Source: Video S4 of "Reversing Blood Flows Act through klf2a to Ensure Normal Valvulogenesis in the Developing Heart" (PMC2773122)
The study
The authors use high-speed imaging of living zebrafish embryos to follow blood flow in the beating heart, change that flow with morpholinos, drugs or temperature, and examine gene expression and valve formation.

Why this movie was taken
Gata1 and gata2 control early blood formation, and morpholinos against them were used to lower hematocrit and so blood viscosity. Three hearts at 48 hpf are shown side by side: gata1 morphant (left), gata2 morphant (middle), gata1/2 double morphant (right). The images are greyscale and appear to be brightfield (the methods give 216 frames per second for brightfield), with no fluorescent marker. In embryos lacking blood cells, injected microbeads labelled the plasma. Opening labels mark ventricle, AV (atrioventricular) canal and atrium; a purple box marks the region scored. The bar below each panel gives the authors' scoring of flow over time: black (+) atrium to ventricle, red (-) ventricle to atrium, white (0) no flow; a white triangle marks the current time. Each panel has its own ms clock, starting at 0 and reading 1605, 786 and 1209 ms (left to right) in the last frame. No scale bar.

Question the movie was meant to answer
What is the direction of flow through the AV canal over the heartbeat in each kind of morphant, and how do they compare?

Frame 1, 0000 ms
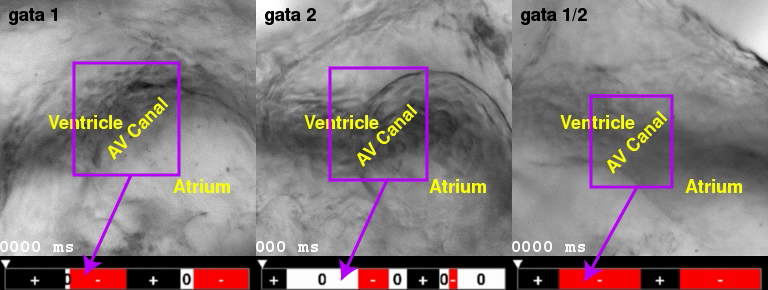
Three 48 hpf zebrafish hearts are compared here, each with an atrium that pumps into a ventricle through the narrow atrioventricular (AV) canal. Each chamber is a thin sleeve of contracting myocardium around an endothelial lining, the endocardium, with cardiac jelly between. At this age the canal has no mature leaflets, so it probably limits backflow by squeezing shut between atrial and ventricular contraction, and some blood can slip back. Endocardial cells elsewhere are known to sense the force and direction of flow, so reversal could matter for valve formation.

Gata1 drives red cell differentiation, and Gata2 supports the blood progenitors upstream. Knocking them down thins the blood, lowering viscosity and wall shear at a given flow rate. The test is whether this changes how long flow runs forward, backward or not at all.

All three hearts start in the forward phase by the authors' scoring, which fits atrial emptying into the ventricle, though a single frame cannot show direction. In the gata2 morphant the atrium bulges as a rounded, sharply bounded chamber that narrows into the canal, so it probably still holds much of its volume. The walls of the other two are less distinct, and individual blood cells or beads cannot be identified with confidence.

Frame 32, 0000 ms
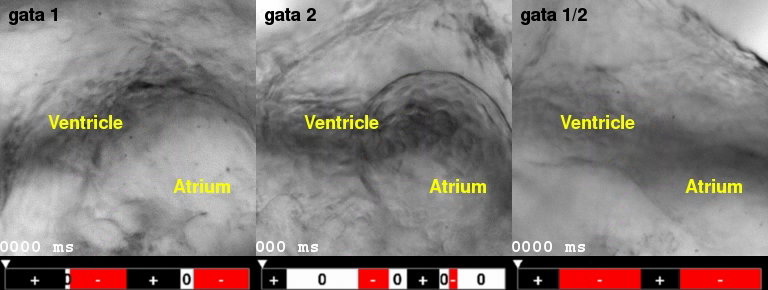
No heartbeat time has passed: all three clocks still read 0, and the chamber walls sit where they were, so contraction and flow have not advanced. The hearts are still paused in the phase the authors score as forward flow.

With the canal no longer covered by its label, the gata2 morphant shows its anatomy better. The curved atrial wall dips inward where it meets the ventricle, and a second fold comes in from the opposite side, so the AV canal is a waist between the chambers. Dark, mottled material continues from the atrium into this waist. It is probably overlapping myocardium and endocardium, perhaps with some cells in the lumen, but a still image cannot separate these. Nor can it show whether the lumen is open, though forward flow would require that. The canal lumen remains unresolved in the gata1 and double morphants.

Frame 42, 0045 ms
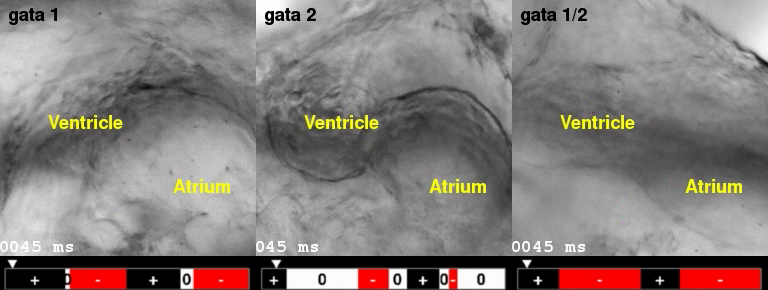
The gata2 morphant is filling its ventricle: the atrial wall draws inward from its rounded dome while the ventricular wall bulges into a smooth, distended curve beside the AV canal. This pairing supports atrial contraction pushing fluid into a relaxed ventricle, consistent with the authors' forward score. The ventricle rounds up mostly in the first 30 ms or so, then more slowly, probably as the atrium runs out of volume or the ventricular wall grows taut.

The dark, mottled material in the atrium breaks up and fades within the same interval. The earlier reading of it as mainly wall tissue is therefore less secure: some may have been luminal contents swept forward, though wall folds moving out of focus could look similar.

The gata1 and double morphants barely change shape. By the scoring bars, 45 ms covers over half of the gata2 heart's forward phase but only a small part of theirs, so each heart is at a different point in forward flow.

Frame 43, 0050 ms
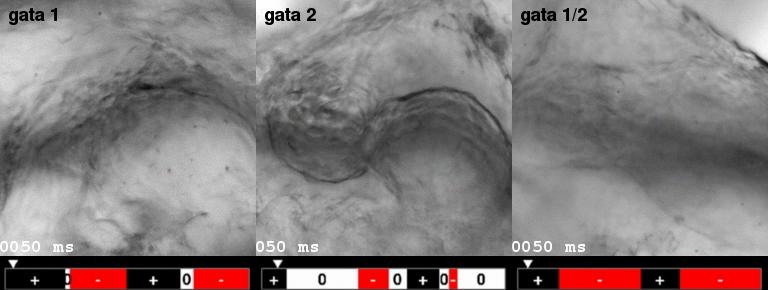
All three hearts stay in the forward phase by the authors' scoring, and no wall moves clearly in these 5 ms, about one camera frame. This is a small fraction of any of these heartbeats, so little shape change is expected. The gata2 ventricle stays distended and its atrial wall holds its curve, which fits the slowing seen earlier. At this scale viscosity dominates and embryonic blood coasts very little, so any flow still going forward probably needs a continuing atrial squeeze, perhaps too slight or too far out of plane to show here.

With the labels gone, the gata2 ventricle shows a thin, smooth outer wall on one side and a cobbled texture on the other, probably cardiac cells or wall folds, and it meets the atrium at a sharp waist, the AV canal. The canal stays blurred in the double morphant. Small specks over the gata1 atrium could be beads or surface debris, and cannot be tracked to show flow.

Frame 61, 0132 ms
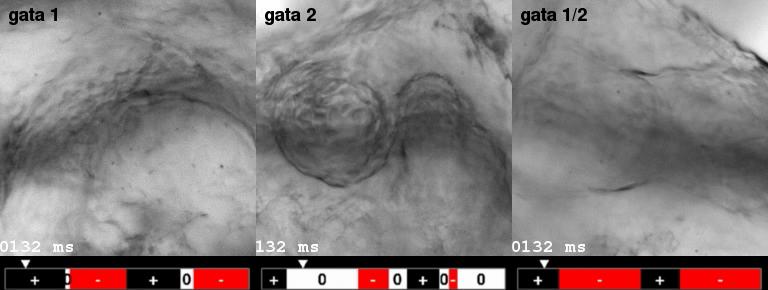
The gata2 atrium keeps emptying and the ventricle rounds into a nearly complete sphere, so atrial contraction was far from finished at 50 ms, and my earlier suggestion that the atrium was running out of volume was premature. By the scoring, canal flow stops at about 80 ms, yet the atrial dome keeps narrowing, most sharply after 105 ms, while the ventricle enlarges only slightly. The canal has probably squeezed shut, or the pressures have balanced; the remaining atrial volume may slip back toward the veins, though movement out of the focal plane could also shrink the outline.

The gata1 heart is filling its ventricle far more slowly. Its atrial arch starts to descend at about 60 ms and the lower ventricular wall edges outward. Several dark specks in the atrium move together toward the AV canal, faster as they near it, past almost still tissue, so they are probably beads or cells carried by plasma. They support the forward score.

In the double morphant, also scored forward, two opposing folds of the ventricular wall sharpen and spread apart as its lower wall moves outward, as expected of a filling ventricle.

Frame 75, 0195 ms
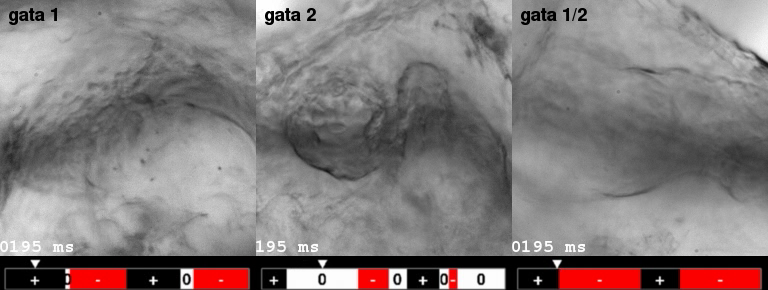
The gata2 ventricle has begun to contract while the authors still score no canal flow. Its free wall starts to retreat at about 120 ms, the wall beside the AV canal crumples from about 155 ms, and the taut sphere becomes smaller. Systole without backflow implies that the canal is held shut, probably by squeezed canal myocardium and cushion tissue, so the ventricle presumably empties into the outflow tract, which is not visible here. The atrial dome shrinks to a narrow finger, and its sustained contraction may help seal the canal. From about 170 ms, blurred dark clumps, probably blood cells, move toward the dome from its far side, an early hint of venous inflow.

The gata1 heart is in forward flow, and its tracers show it well. Several specks, two of them large and dark, converge on the canal from the atrium and accelerate as they approach, as plasma must where the lumen narrows. Its atrial arch keeps descending and its lower ventricular wall keeps moving out.

The double morphant's ventricular folds slow as it reaches the end of its scored forward phase, so it is probably nearly full; reversal follows in the scoring with no zero-flow pause.

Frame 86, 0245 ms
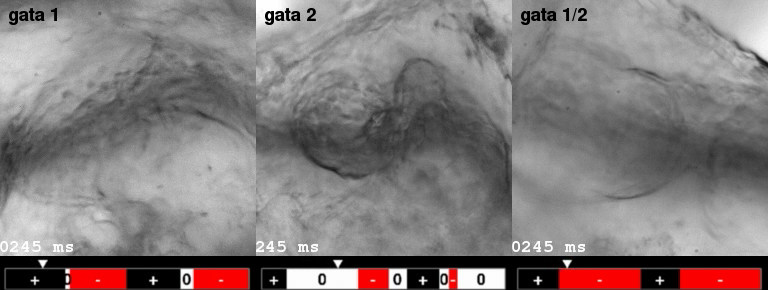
The gata2 ventricle stays in systole with no canal flow scored. Its outer wall hardly moves, while the pale area inside narrows and the folded tissue at the AV canal bunches into a dense plug pressed toward the ventricle. That fits canal myocardium and cushion tissue being squeezed together to block backflow, although overlapping walls could look similar. The atrium stops shrinking, and by the end its tip is rounder above a narrow neck, perhaps the start of relaxation. Dark clumps, probably blood cells, keep streaming toward the dome from its far side while the canal is closed, so the atrium is refilling from the veins.

The gata1 heart, still scored forward, fills its ventricle faster. The last large specks run into the canal by about 205 ms and are lost among the walls, and a thin lower ventricular wall then emerges and moves outward as the atrial arch comes down.

The double morphant has passed into scored reversal. Pleated tissue gathers on the atrial side of the canal, and a curved wall emerges between the two folds, outlining the ventricular end. Pressure there may be rising before the canal can seal, but I can follow no tracer here.

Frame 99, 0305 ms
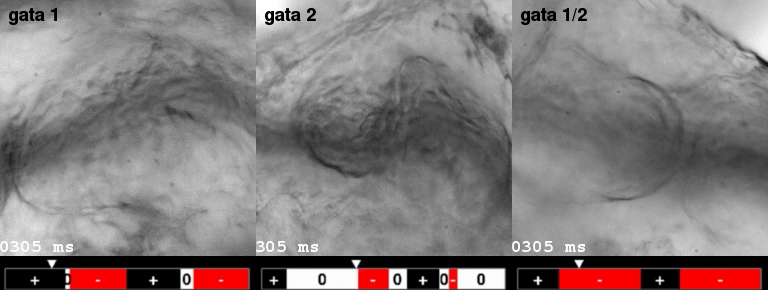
The gata2 heart ends its no-flow phase as ventricular squeeze overlaps with atrial relaxation. Its ventricle becomes slightly smaller and more crumpled, while the atrial neck disappears and the atrium broadens, supporting the earlier hint of relaxation. Dark clumps continue to enter the dome from the venous side. The dense plug at the AV canal loosens into separate pleats. Reversal is scored to start about now, so the canal is probably losing its seal while ventricular pressure still exceeds atrial pressure, though pleats moving out of focus could look similar.

The gata1 heart, still scored forward, is completing atrial emptying. From about 250 ms a dark speck that had hung in the atrium speeds up and crosses the pale lumen toward the ventricle, past slowly moving folds, so it is probably a bead or cell carried by plasma and it supports the forward score. The atrial arch sinks and the lower ventricular wall rounds out into a clear curve.

The double morphant stays in scored reversal. Its rounded chamber end sharpens with little loss of size, so backflow is not matched by an obvious squeeze in this plane.

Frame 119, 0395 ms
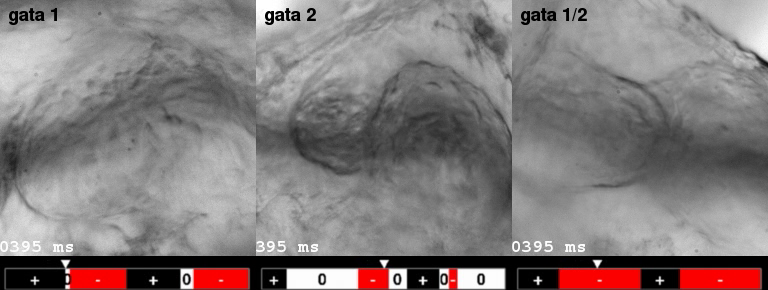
The gata2 heart is in atrial diastole during its scored reversal: the atrium swells from a narrow tip into a broad dome, fastest from about 336 to 382 ms. The ventricle stays crumpled, but its far end begins to creep outward from about 330 ms and faster after about 380 ms, an early sign of relaxation. The atrium gains far more outline than the ventricle loses, so backflow probably adds only part of the filling and the veins supply the rest. Dark mottled material builds up as clumps arrive from the venous side, so it is probably mostly blood cells, although folded lining may add to it.

The gata1 heart reaches the end of scored forward flow with its ventricle nearly full: the lower ventricular wall is close to its widest curve and the atrial arch close to its lowest. The best-followed speck keeps moving toward the ventricle but slows to a creep after about 340 ms, as expected when atrial emptying runs out.

In the double morphant, the rounded chamber end now draws inward and pleats toward the canal, so the squeeze I could not see earlier has appeared, consistent with ventricular contraction driving the scored backflow.

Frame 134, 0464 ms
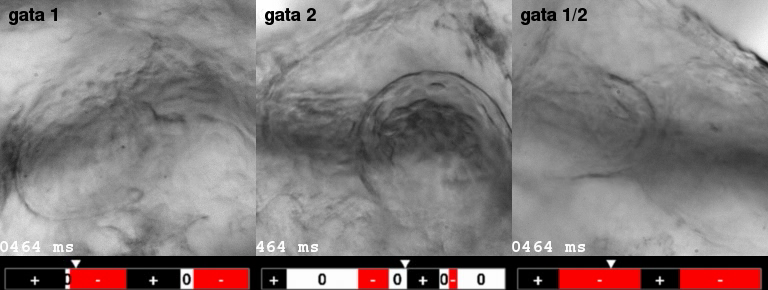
The gata2 heart passes from scored reversal (ending near 409 ms) into a no-flow pause of about 60 ms, and its ventricle relaxes. The far end moves steadily outward and the crumpled surface draws into long parallel pleats, so between 395 and 464 ms the ventricle lengthens by about a third. It becomes shallower as it does so, which suggests a change of shape with little gain in volume, as expected if muscle relaxes and recoils behind a closed AV canal. The atrium's beaded wall smooths into a taut dome, probably near full. Its dark contents sit inside a pale rim with its own inner outline, probably cardiac jelly and endocardium around blood.

The gata1 heart pauses near 396-428 ms, then enters scored reversal. Its speck comes to rest near the ventricular side of the canal. A hooked fold appears on the lower side of the canal, facing the sharpened upper fold, probably canal wall and cushion drawn in. The lower ventricular wall reaches its widest and turns inward, and the atrial arch rises.

The double morphant stays in reversal as its rounded chamber end keeps shrinking slowly, supporting a prolonged ventricular squeeze without an effective canal seal.

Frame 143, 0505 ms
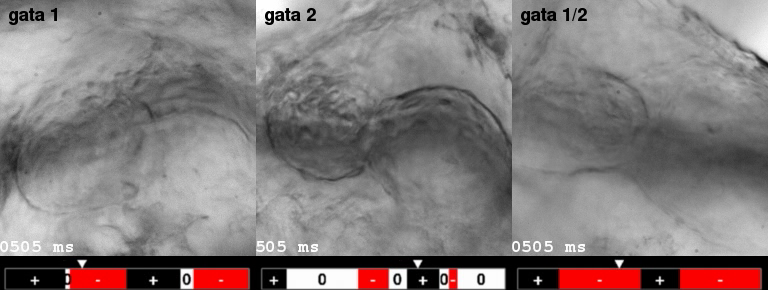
The gata2 heart begins a second beat: atrial systole refills the ventricle as forward flow is scored from about 470 ms. The atrial dome flattens and draws away from the AV canal while the ventricle's long pleats break into cobbles and its lower wall rounds out, quickest before about 490 ms and more slowly after. The stretched, shallow chamber now becomes deep and round, so this is the true filling step, with fluid arriving under atrial pressure and unfolding the wall. The canal reappears as a waist, but its lumen is unresolved. The atrium's dark contents again fade during emptying, as expected if blood cells are ejected.

The gata1 heart, in scored reversal, now shows backflow by tracer. The speck resting in the ventricle starts toward the canal and is lost at about 477 ms; a dark speck, perhaps the same one, appears on the atrial side at about 486 ms and shoots deeper into the atrium, slowing within 20 ms. Meanwhile the atrial arch sharpens and rises, partly filled by this backflow.

The double morphant stays in reversal, its chamber end retreating only slightly, as a slow, continuing squeeze would produce.

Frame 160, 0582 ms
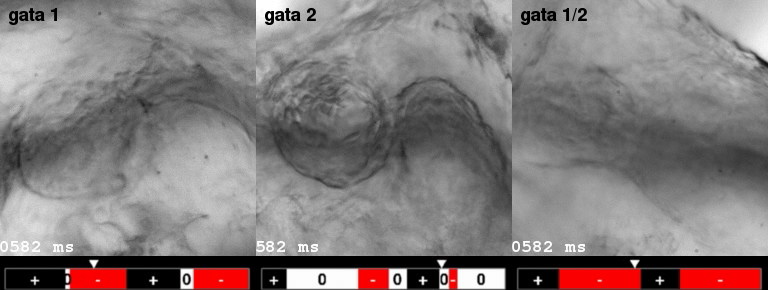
The gata2 heart completes its second filling: the ventricle swells into a near sphere as the atrial wall draws in and becomes thicker and beaded, as expected when contracting cells shorten. Forward flow is scored to stop near 573 ms; by then the ventricle has almost stopped growing, yet the atrial dome keeps narrowing to 582 ms. This repeats the first beat and supports canal closure or pressure balance before atrial systole ends. Layered wall tissue gathers at the canal, but any seal is unresolved.

In the gata1 heart, still in scored reversal, the ventricle shrinks as its lower wall moves steadily inward, while the atrial wall bows outward. The speck that entered the atrium drifts deeper and slows, so backflow through the open canal is continuing but weaker along its path, though veins may also fill the atrium.

The double morphant's chamber end retreats and fades as scored reversal nears its end at about 609 ms, probably from late contraction plus movement out of focus. Two small specks on the atrial side drift deeper into the atrium while slowing, which supports backflow that is running down.

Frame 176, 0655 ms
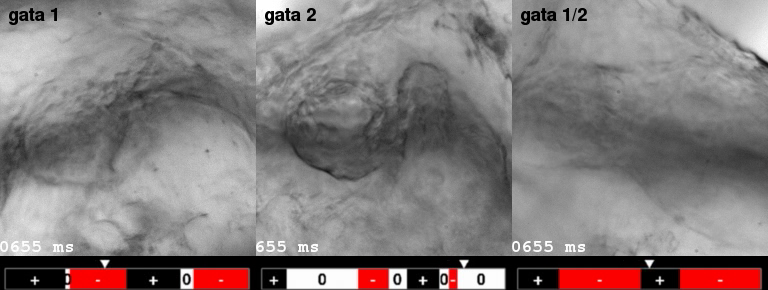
The gata2 heart moves into ventricular systole, with a brief leak at the AV canal. Reversal is scored from about 606 to 631 ms, just as the ventricular wall facing the canal pulls in and crumples and the smooth sphere begins to shrink. Flow then stops while the ventricle keeps contracting and pleated tissue bunches into a dense mass at the canal, so canal muscle and cushions probably finish sealing slightly late. The first beat had no scored leak at this stage, so closure varies between beats. The atrium narrows to a finger throughout, so backflow does not visibly refill it, and its sustained squeeze may limit the leak.

The double morphant switches from reversal to forward flow near 609 ms without a scored pause, and its tracers turn with it. Two specks in the atrium stop at about 600-614 ms and then run back toward the ventricle, gaining speed. The ventricular folds have barely begun to spread, so the fluid turns before the wall visibly stretches.

In the gata1 heart, the ventricle continues to shrink during scored reversal, supporting prolonged contraction against an open canal, while its atrial speck has nearly stopped.

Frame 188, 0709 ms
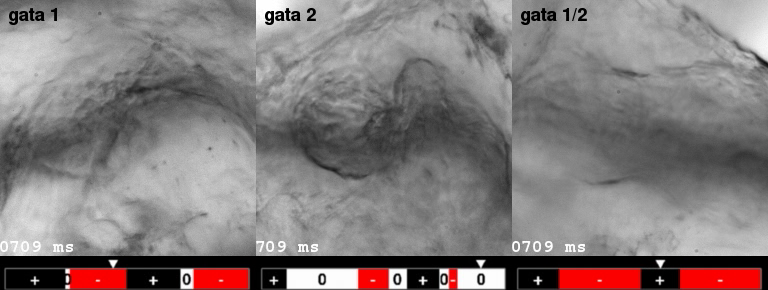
The gata2 heart continues ventricular systole behind a closed AV canal. The pale space inside the ventricle narrows and breaks into folds as the walls come together, while the outer wall moves little. Pleated canal tissue packs into a dense mass against the ventricle, as expected if canal muscle and cushions are squeezed into a plug. With no flow scored, the ventricle probably ejects into the outflow tract, out of view. By the end, the atrial finger has a rounder tip and a new inner fold, an early hint of relaxation. The heart looked much like this at 245 ms, so despite the brief leak the beat repeats, about every 465 ms.

The gata1 heart stays in reversal and its ventricle keeps contracting at a steady pace, the lower wall rising further. At about 655-700 ms new specks appear on the atrial side of the canal and move deeper into the atrium, past a neighbour that stays with the tissue, so backflow is still running.

The double morphant, scored forward, spreads its two ventricular folds again as the lower wall moves outward quickly, and a speck runs toward the ventricle, which ties filling to forward flow.

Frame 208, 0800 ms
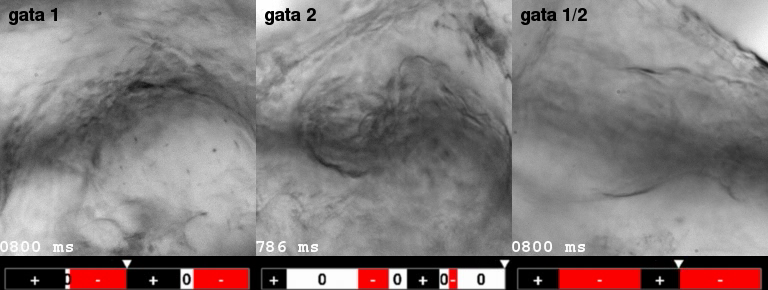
The gata1 heart and the double morphant both change flow direction near 800 ms, without a scored pause: reversal gives way to forward flow in gata1, and forward to reversal in the double. Canals this leaky probably carry flow whichever way the pressure gradient points.

In the gata1 heart, another speck enters the atrium near the canal at about 700 ms and moves deeper, slowing until it nearly stops by 800 ms, so backflow runs down before the switch. The lower ventricular wall reaches its highest, most contracted position at about the same time, and the atrial arch is full.

In the double morphant, the ventricular folds stop spreading by about 775 ms, and by about 786 ms a curved chamber end appears between them, as it did early in the first reversal. Its walls therefore repeat with flow, every 600 ms or so, about two-thirds of it backward. The shape emerging slightly before the scored switch suggests ventricular tension builds first.

The gata2 recording ends at 786 ms, still scored no flow. Its atrium broadens, dark round bodies, probably blood cells, move up into the dome from the venous side, and the canal plug loosens into pleats, as before the first late reversal.

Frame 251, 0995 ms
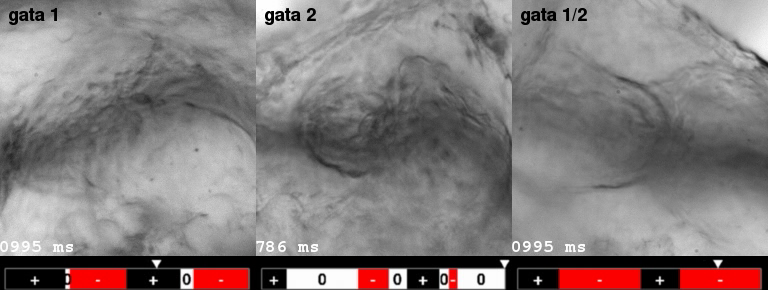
The double morphant's two chambers now move as a pair during scored reversal, the best structural support so far for backflow. From about 864 ms, the ventricle draws into a rounded end, and an inner line separates from its wall and bunches toward the AV canal. This is probably endocardium and cardiac jelly buckling inside shortening myocardium, although two folds of one wall could look similar. Across the canal, pleated tissue smooths out by about 932 ms, then the opposite wall bows outward, as expected of a relaxed atrium filling. The waist sharpens without stopping scored flow, so tissue can gather there without sealing it. Veins may contribute to the filling.

The gata1 heart is in forward flow, again shown by tracers. The speck that had just stalled in the atrium turns back toward the canal soon after 800 ms, and others converge on it and speed up by about 910 ms; one larger speck farther away only drifts. The lower ventricular wall moves out steadily and the atrial arch begins to descend, so slow atrial systole is filling the ventricle. The gata2 panel stays frozen at its end.

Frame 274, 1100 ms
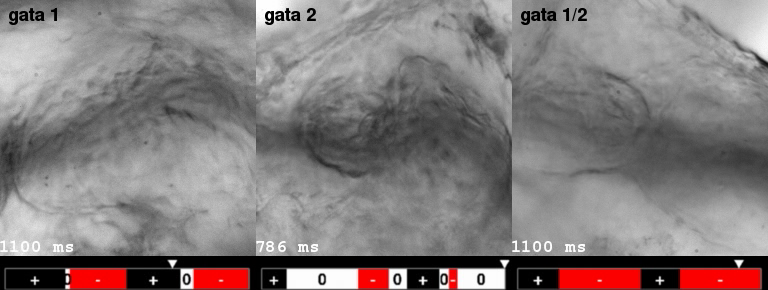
The gata1 heart is filling its ventricle at its fastest. One dark speck crosses the pale lumen from the atrium toward the ventricle, quickest between about 1032 and 1082 ms, then slows. A fainter one ahead travels the same way, while the wall fold and a third speck drift the opposite way. The moving specks are therefore probably beads or cells carried by plasma, and the third probably sits on tissue. Meanwhile a curved ventricular wall emerges and rounds out as the fold beside the atrium thickens and the atrial arch sinks and fades, as expected if atrial contraction transfers volume forward. The heart looked nearly the same at about 300 ms, so the beat repeats about every 800 ms.

The double morphant stays in scored reversal: its ventricular end retreats and narrows around nested inner lines, probably lining and jelly compressed by shortening muscle. A faint speck drifts deeper into the atrium from about 1015 ms, slowly, as weak backflow would carry it. This slow squeeze has still not sealed the canal, by the scoring. The gata2 panel remains frozen.

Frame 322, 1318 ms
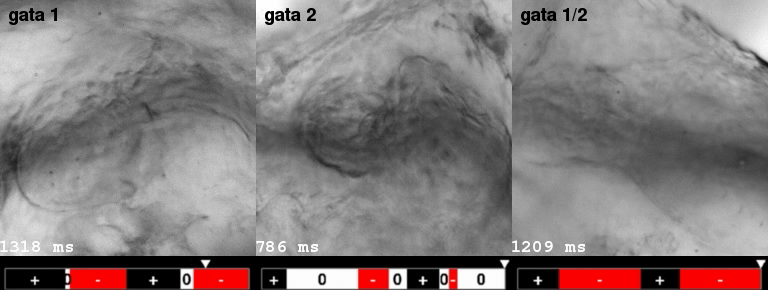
The gata1 heart passes from forward flow through a pause to scored reversal, as its AV canal is drawn in. The lower speck in the pale lumen advances toward the ventricle until about 1173 ms, then stalls, close to the no-flow phase (about 1160 to 1242 ms), and a speck inside the filled, rounded ventricle lies almost still through the pause.

As reversal begins, a hooked fold stands out on the lower side of the canal, opposite the dark upper fold, as in the first beat, and by 1318 ms both shift toward the ventricle. These are probably canal wall and cushions pulled by contracting ventricular muscle. The atrium meanwhile bulges into a smooth arc, as expected if it relaxes and refills, partly from the veins. The folds are sharpest after the pause, so gathered tissue does not mean a seal. From about 1260 ms the ventricular speck starts to move with the rising wall, and smaller ones ahead of it edge toward the canal, an early sign of backflow. Reversal recurs after about 815 ms, with a longer pause before it.

In the double morphant, the ventricular end retreats and fades, and its recording ends at 1209 ms still in reversal.

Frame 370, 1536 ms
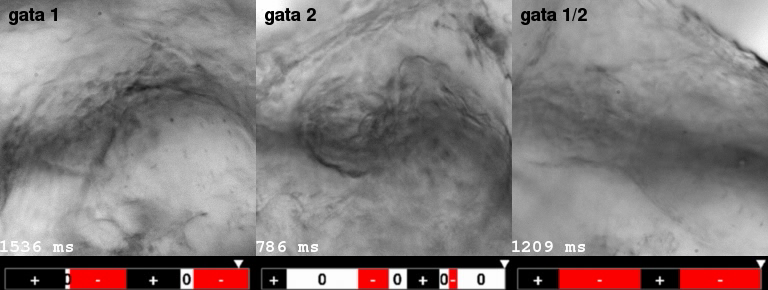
The gata1 heart is in full ventricular systole, and scored reversal continues throughout. The lower ventricular wall rises steadily, turning the rounded chamber into a narrow wedge, while the atrium swells into a higher, smoother arch. The opposing canal folds are pulled toward the ventricle and merge into a dense oblique band, probably canal wall and cushion tissue crowded together by shortening muscle. This band has not stopped scored backflow, although overlapping walls could exaggerate how closed it looks.

Tracers support the backflow on both sides of the canal. The ventricular speck heads toward the canal and is lost from view early, others appear on the atrial side, and one moves deeper into the atrium from about 1427 ms before slowing. The specks are probably beads or cells carried in plasma, but none can be followed through the canal itself, and venous inflow could also stir the atrium.

The gata2 and double morphant recordings have ended.

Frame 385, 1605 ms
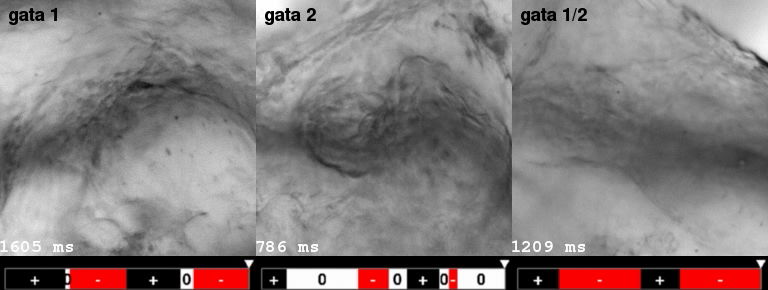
The gata1 heart is at the end of ventricular systole, and its backflow appears to be running down, although reversal is scored to the end. A dark speck appears on the atrial side of the AV canal at about 1550 ms, moves deeper into the atrium, slows, and is nearly still by 1595 ms; a higher speck stops its smaller drift by then too. These are probably beads or cells carried by plasma, stalling as chamber pressures balance. This strengthens the case for backflow, though the speck is not seen crossing the canal. The canal band withdraws toward the ventricle, then fades, probably from late contraction or focus, while the atrial arch stays full.

By the scoring, reversal fills about two-thirds of the double morphant's record, nearly half of gata1's and about one-sixth of gata2's, where no flow dominates. Low hematocrit alone therefore does not set one flow pattern; canal sealing and beat timing probably matter too, but this is one heart each, without a control.

